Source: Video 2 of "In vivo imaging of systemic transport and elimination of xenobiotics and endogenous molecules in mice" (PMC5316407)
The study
The authors set up two-photon imaging of intact liver, kidney and intestine in living, anaesthetised mice, using reporter mice, injected dyes and antibodies, to follow how compounds move through the tissues of these organs.

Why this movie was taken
It is part of the basic description of liver morphology, with no drug or damage treatment mentioned. It shows the surgically exposed liver of a wild-type mouse given Rhodamine 123 (green), a cationic dye that reports mitochondrial membrane potential. Blue marks nuclei, most likely Hoechst, the only nuclear dye the paper lists; the caption does not name it. The paper names hepatocytes and one Kupffer cell (a resident liver macrophage), marked by the arrow. Single panel, raw data without registration or de-shaking. The printed clock runs from 0 to 6 min over 26 frames; the exact frame interval is not stated. Scale bar 10 µm.

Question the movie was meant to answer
What does the mitochondrial dye show in hepatocytes and in the arrowed Kupffer cell of a living liver, and does anything change over minutes?

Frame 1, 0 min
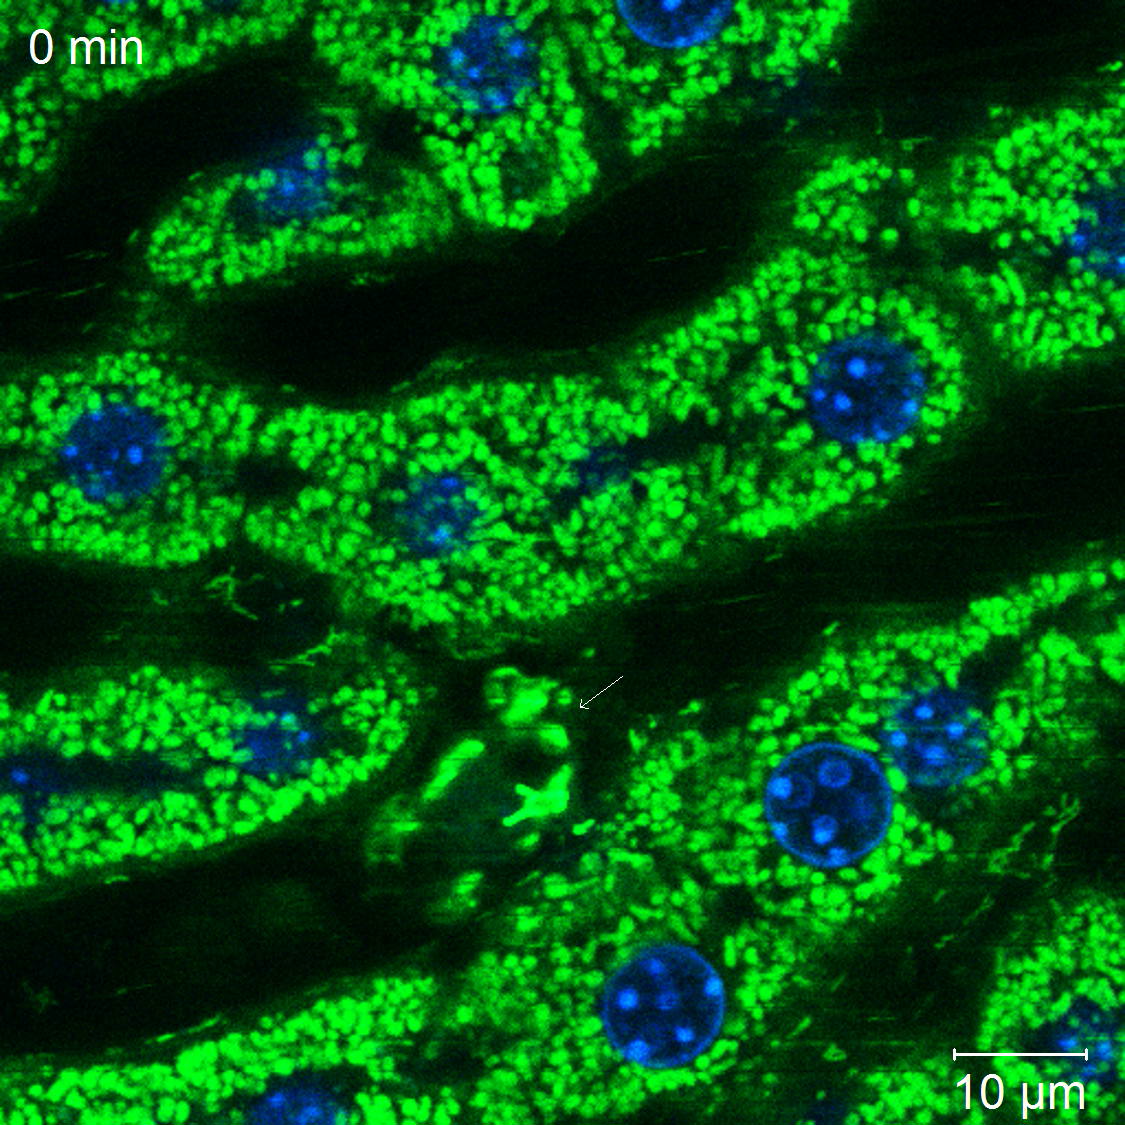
Hepatocytes are holding strongly charged mitochondria here, in a liver that still has its blood supply. They form branching plates beside sinusoids, the capillaries that bring them oxygen, nutrients and circulating compounds. Respiration keeps the mitochondrial matrix negative, so the cationic Rhodamine 123 concentrates there. Each hepatocyte is packed with separate, round to short-rod mitochondria, as expected of a cell that makes much ATP for synthesis, transport and detoxification. They leave clear the nucleus and some narrow bands along the middle of the plates, between neighbouring cells, which are probably the bile canaliculi with the cytoplasm around them. The nuclei carry the bright heterochromatin spots typical of mouse cells; their differing sizes may reflect ploidy or where the optical plane cuts them.

The sinusoids hold little dye, and the faint streaks in them are probably blood cells passing during the scan. Sparse, thread-like mitochondria along their edges probably belong to endothelial or stellate cells, which have thin cytoplasm.

The arrowed Kupffer cell sits in a sinusoid, where these macrophages catch particles from blood. Its signal lies in a few large, intense, partly branched bodies around darker spaces. These could be clustered or fused mitochondria, though dye in phagocytic compartments is not excluded; the dark spaces may be vacuoles. The movie now tests whether potential holds in hepatocytes, and whether this macrophage rearranges, over six minutes.

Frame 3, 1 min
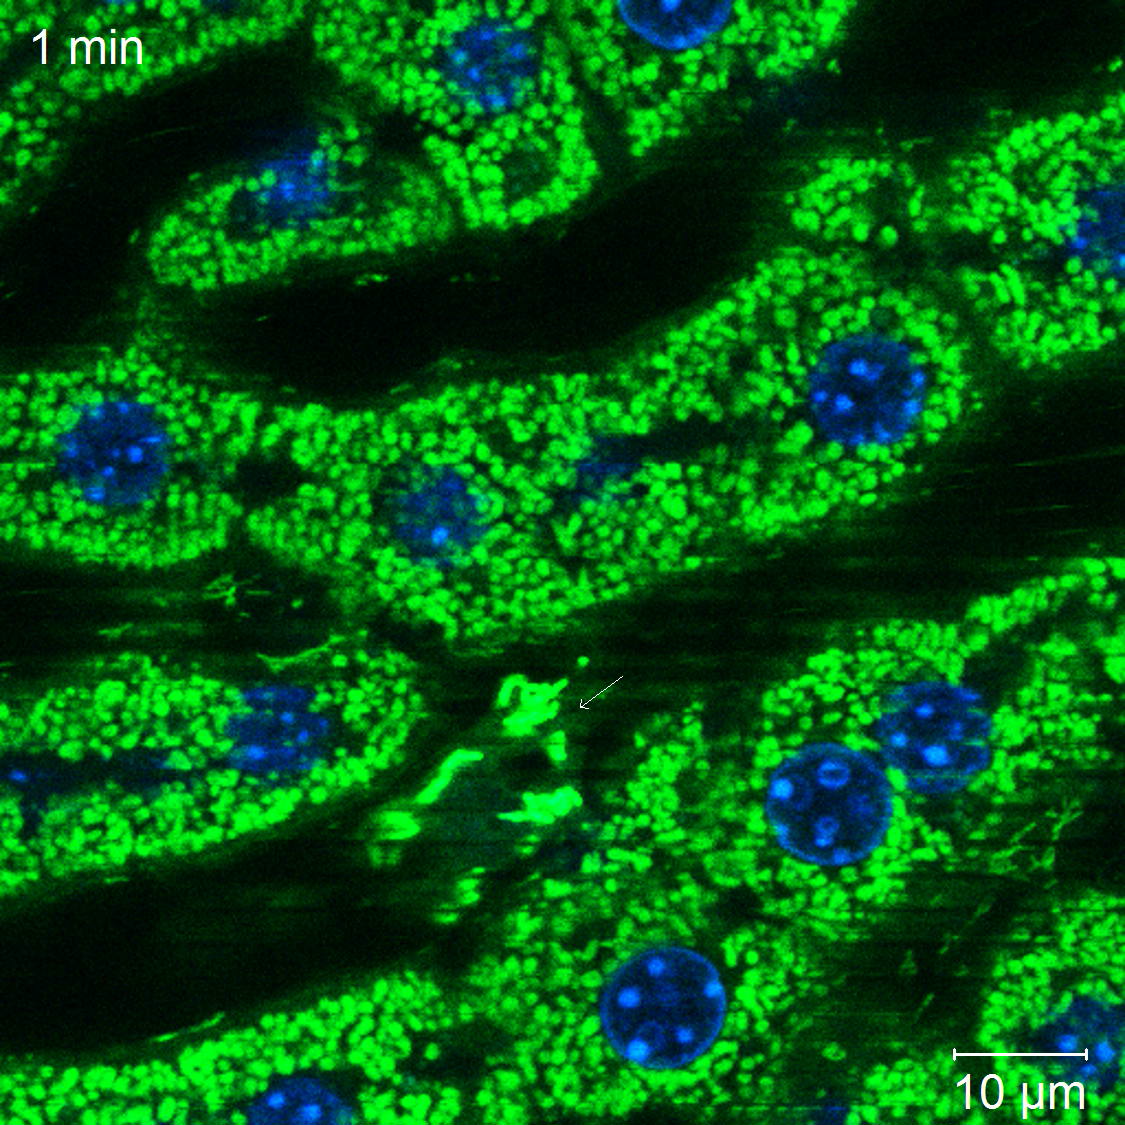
The arrowed Kupffer cell is rearranging its Rhodamine 123-loaded bodies within about a minute while staying at the same place in its sinusoid. The branched body has flattened into a frayed bundle, the rod has become thinner and bent, and the rounded cluster near the arrow now shows folded, thread-like parts. Such strands favour clustered or networked mitochondria over dye in round phagocytic compartments, though they don't prove it. The cell is probably moving them along microtubules as its cytoplasm shifts. Its large central space has a weak nuclear-dye tint, so it may be an out-of-focus nucleus rather than a vacuole.

The neighbouring hepatocytes keep their dense, bright mitochondria, with no sign of lost potential. One hepatocyte nucleus next to this sinusoid now shows a wider section, so a small depth shift probably accounts for part of the change in the macrophage, and also in the fine sinusoid-lining mitochondria.

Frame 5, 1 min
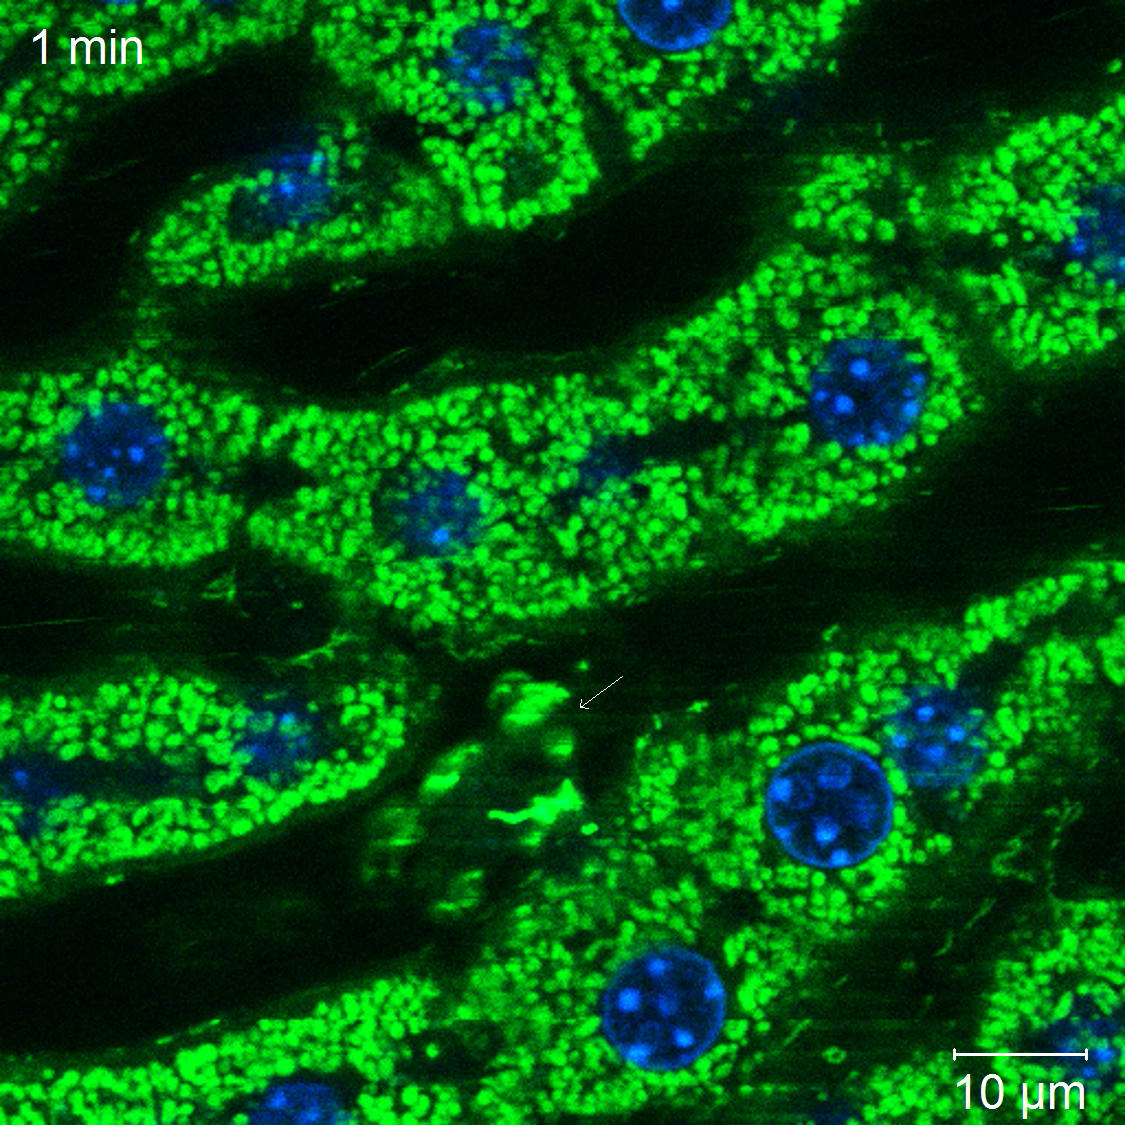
The liver has most likely shifted slightly in depth, so the arrowed Kupffer cell is now cut at another level rather than losing mitochondrial potential. Its upper bundle and rod, still crisp partway through the interval, soften and dim together. In the same step, the hepatocyte nucleus across the sinusoid shrinks to a fainter cap with mitochondria showing over it, and one of the paired nuclei narrows. Breathing or a settling organ could do this.

One Rhodamine 123-rich body stays sharp and now shows a thin, wavy tail. This again favours elongated, connected mitochondria, though the tail may have extended or only come into the plane. The faint nuclear tint in the cell's centre weakens, which fits a nucleus leaving the plane. The earlier note's claim of active rearrangement therefore needs more caution.

Hepatocyte mitochondria stay separate and strongly loaded, so their potential appears to hold. The thread-like mitochondria at the sinusoidal edges, probably in lining cells, were visible from the start and stay visible through this step, so those cells seem to keep their potential too.

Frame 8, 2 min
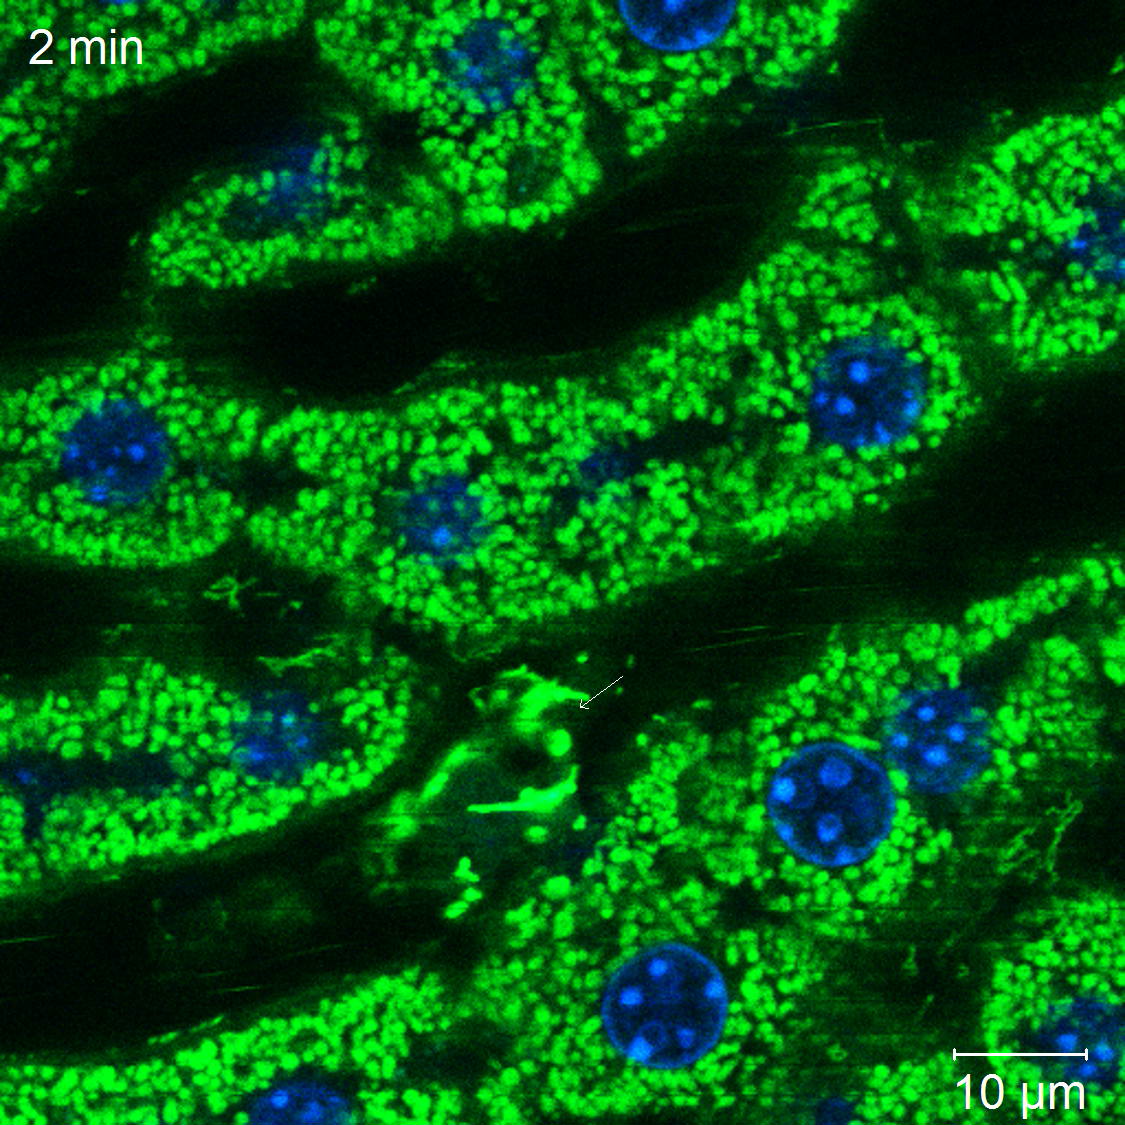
The Kupffer cell is now showing movement of its own, because one Rhodamine 123-rich body reshapes while the hepatocyte nuclei on its own side of the sinusoid barely change. Its wavy tail straightens first and then reaches further across the cell, giving a smooth strand about 8 µm long with its thick end near the cell edge. A mitochondrion, or several joined end to end, pulled along microtubules would probably look like this, and a round phagosome would not. The nucleus in the plate across the sinusoid does shrink partway through, so the tissue is not fully still.

The rest changes mostly in the last step. The upper bundle opens into fine branches, the side rod lengthens, a compact chain appears at the lower edge, and a round body sharpens beside a dark space, possibly a vacuole. Nearby hepatocyte mitochondria and chromatin spots also change, so a small depth shift contributes. The recovery of these bodies supports the view that their earlier dimming was not lost potential.

Hepatocytes keep their mitochondria densely loaded, with no sign of depolarisation.

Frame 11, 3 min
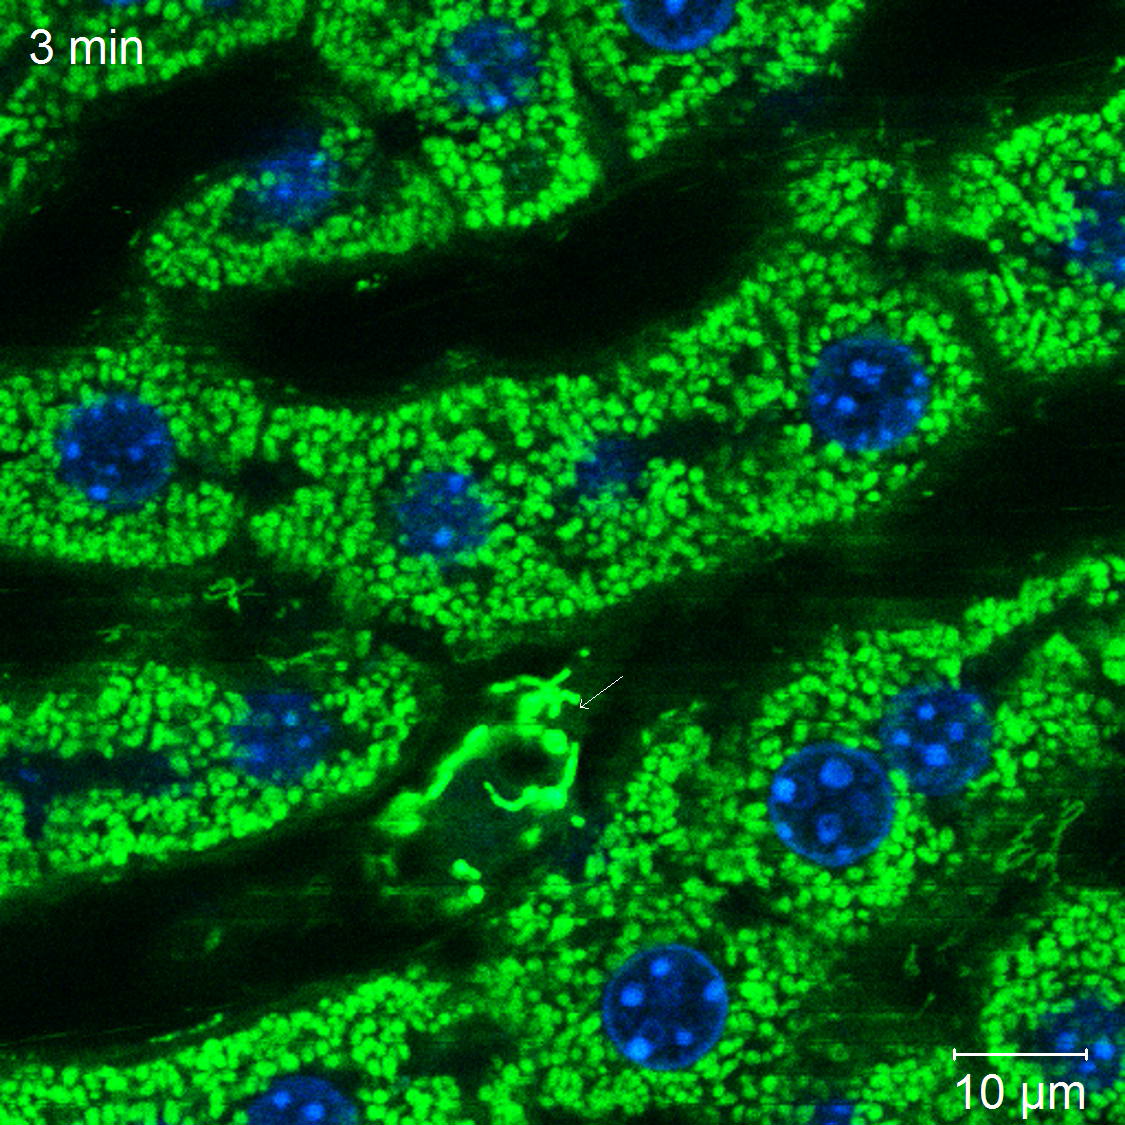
The Kupffer cell is bending one of its mitochondrial strands at one end and extending it at the other, without losing potential along it. The strand that lay straight across the cell first pulls back slightly and becomes wavy, then curves, and finally curls its free end up toward the dark space. Its thick end stays anchored near the cell edge but sends an arm along that edge, which grows from about 2 to 4 µm and reaches the round body above. This stepwise bending and extension of an intact, Rhodamine 123-loaded body fits a flexible mitochondrion pushed or pulled by motors or by shifting cytoplasm.

In the last step the side rod sharpens into a longer, knob-ended strand and the upper bundle resolves into short branches. Some hepatocyte nuclei also become wider and clearer then, so refocusing probably contributes.

The new arm leaves the dark space almost ringed by mitochondria. The space lacks the nuclear tint seen beside it; this favours a vacuole, though its contents are unknown.

Hepatocyte mitochondria stay separate and strongly charged. The cross-shaped mitochondria of a nearby sinusoid-lining cell largely keep their form, so the macrophage's are more mobile than these.

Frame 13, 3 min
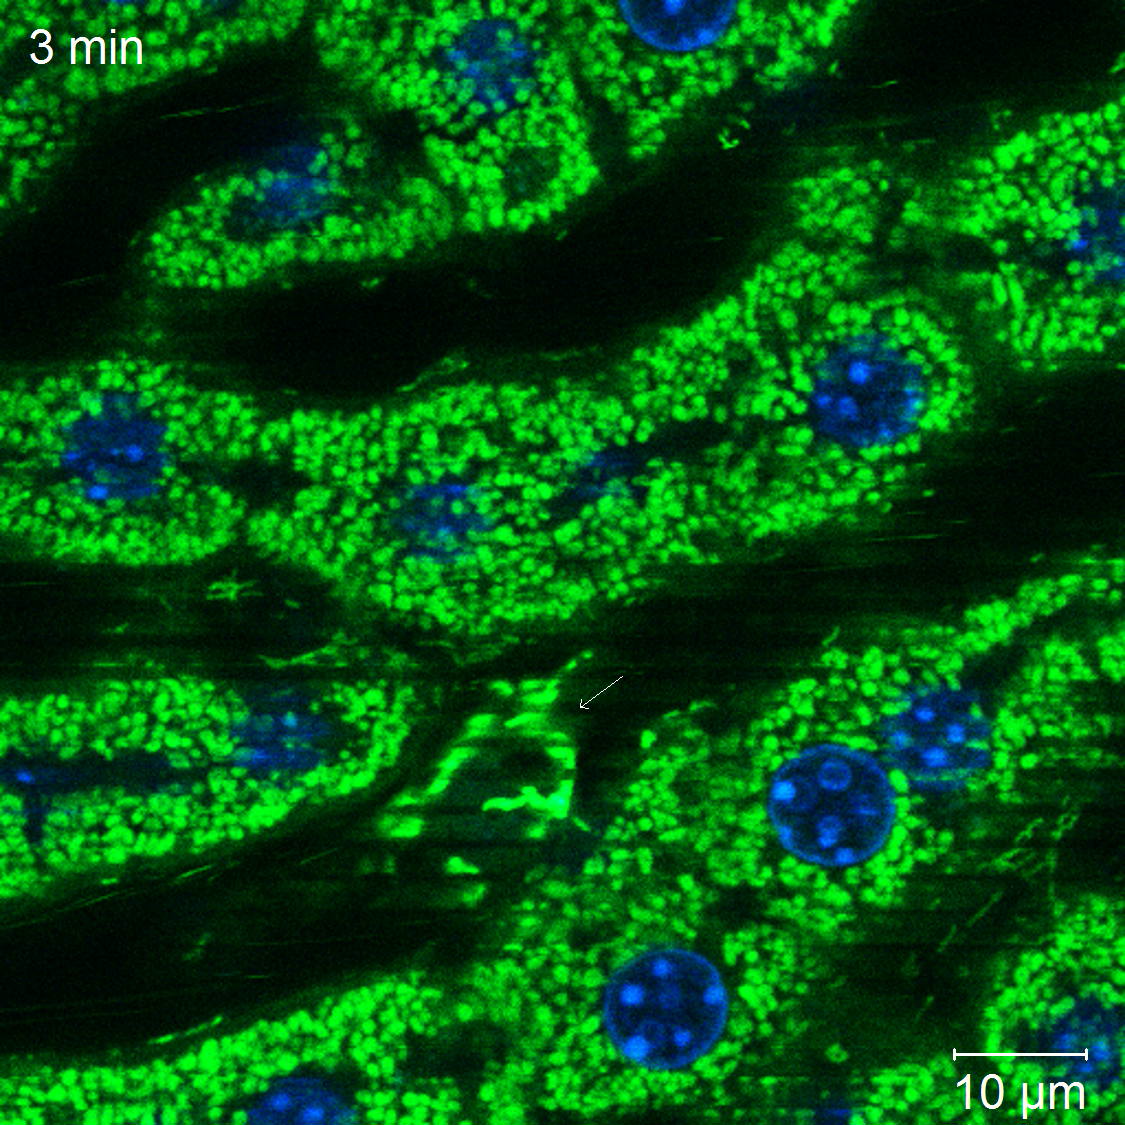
The Kupffer cell keeps reworking the same mitochondrial strand, which first curls its free end into a tight hook and then straightens back out across the cell. Such reversal within two frames fits a flexible, still-charged mitochondrion tugged by motors or shifting cytoplasm more than one-way transport. Its thick end stays anchored, and the small separate body beyond it now looks like a short tail pointing at it, perhaps joining it or just coming into plane. The upper bundle meanwhile pushes a thin strand toward a small Rhodamine 123-rich body that had lain alone beside the sinusoid from the start, and by the last scan the two almost meet.

The stepped gaps in the upper bundle and side strand should not be read as fission, because the liver moved during the scan: similar banding crosses neighbouring hepatocytes, and several of their nuclei now show a smaller section. The dark space persists through this, still consistent with a vacuole.

Bright streaks cross the sinusoid below the macrophage midway, then only fine ones remain, which suggests that flow continues. Mouse red cells lack mitochondria, so the carriers are probably leukocytes or platelets. Hepatocytes remain strongly charged.

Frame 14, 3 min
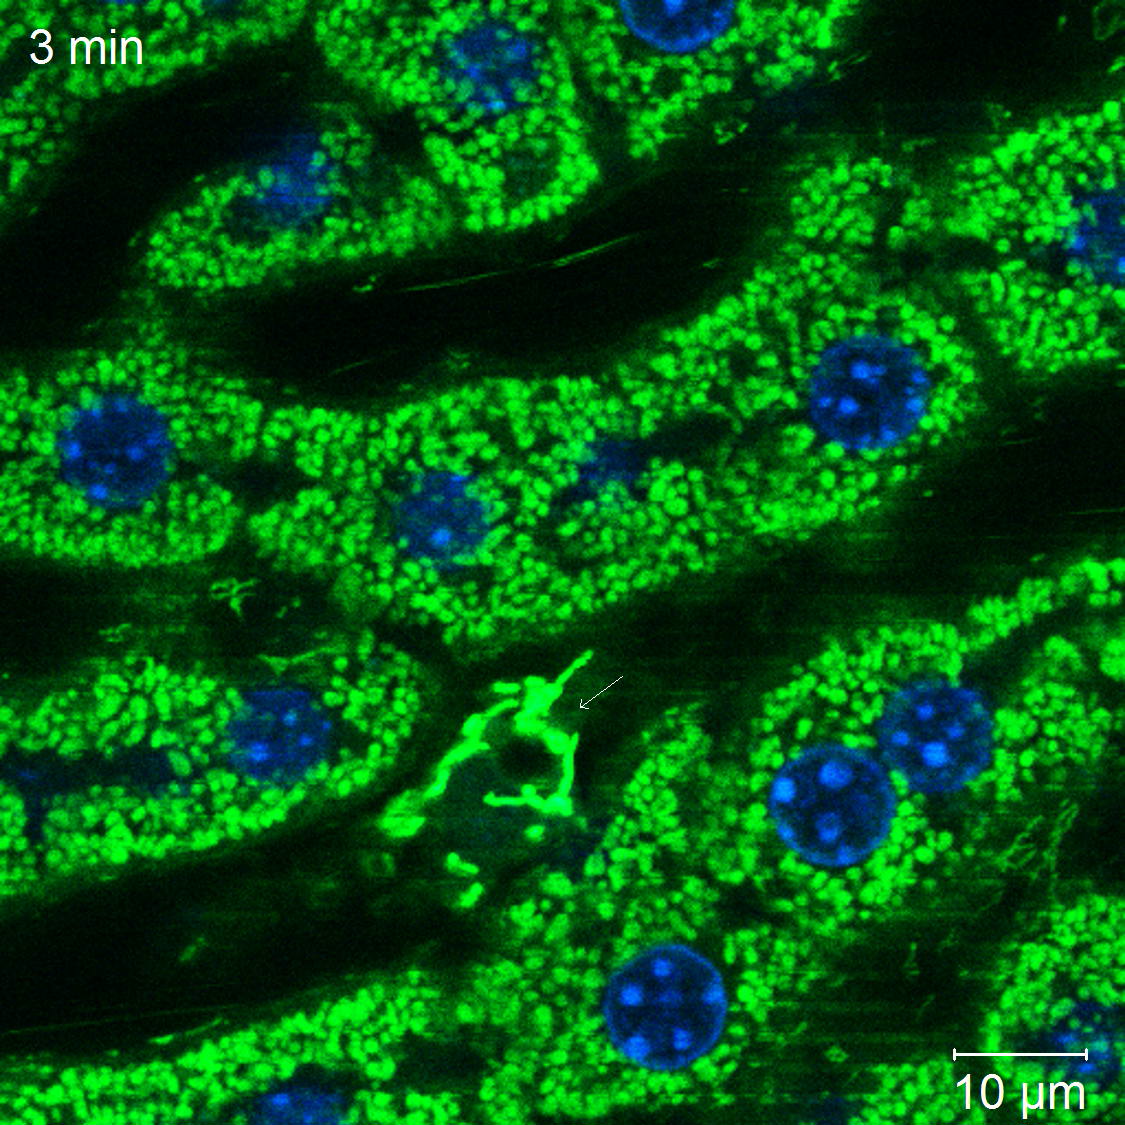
The Kupffer cell's mitochondria now show as long, mostly continuous, strongly charged strands, because the liver is steadier during this scan. The side strand runs almost unbroken for roughly 10 µm, and the upper bundle joins a branch that curves around the dark space. The thin strand from the upper bundle now runs unbroken to the small body beside the sinusoid, as a tapered tip. The neighbouring hepatocyte nuclei regain round, clear outlines in the same step, which confirms that the previous gaps came from tissue motion and not fission.

The bent strand changes little: it stays extended, with a small knob along it. The short tail beyond its thick end is now only a faint blur, probably out of the plane, so whether it fused cannot be told. The dark space, about 3-4 µm wide, is rounder and nearly enclosed, still consistent with a vacuole. The faint nuclear tint beside it lies between mitochondrial strands, as expected of a nucleus just out of plane.

Hepatocyte mitochondria keep their charge, and fresh streaks in another sinusoid suggest that blood is still flowing.

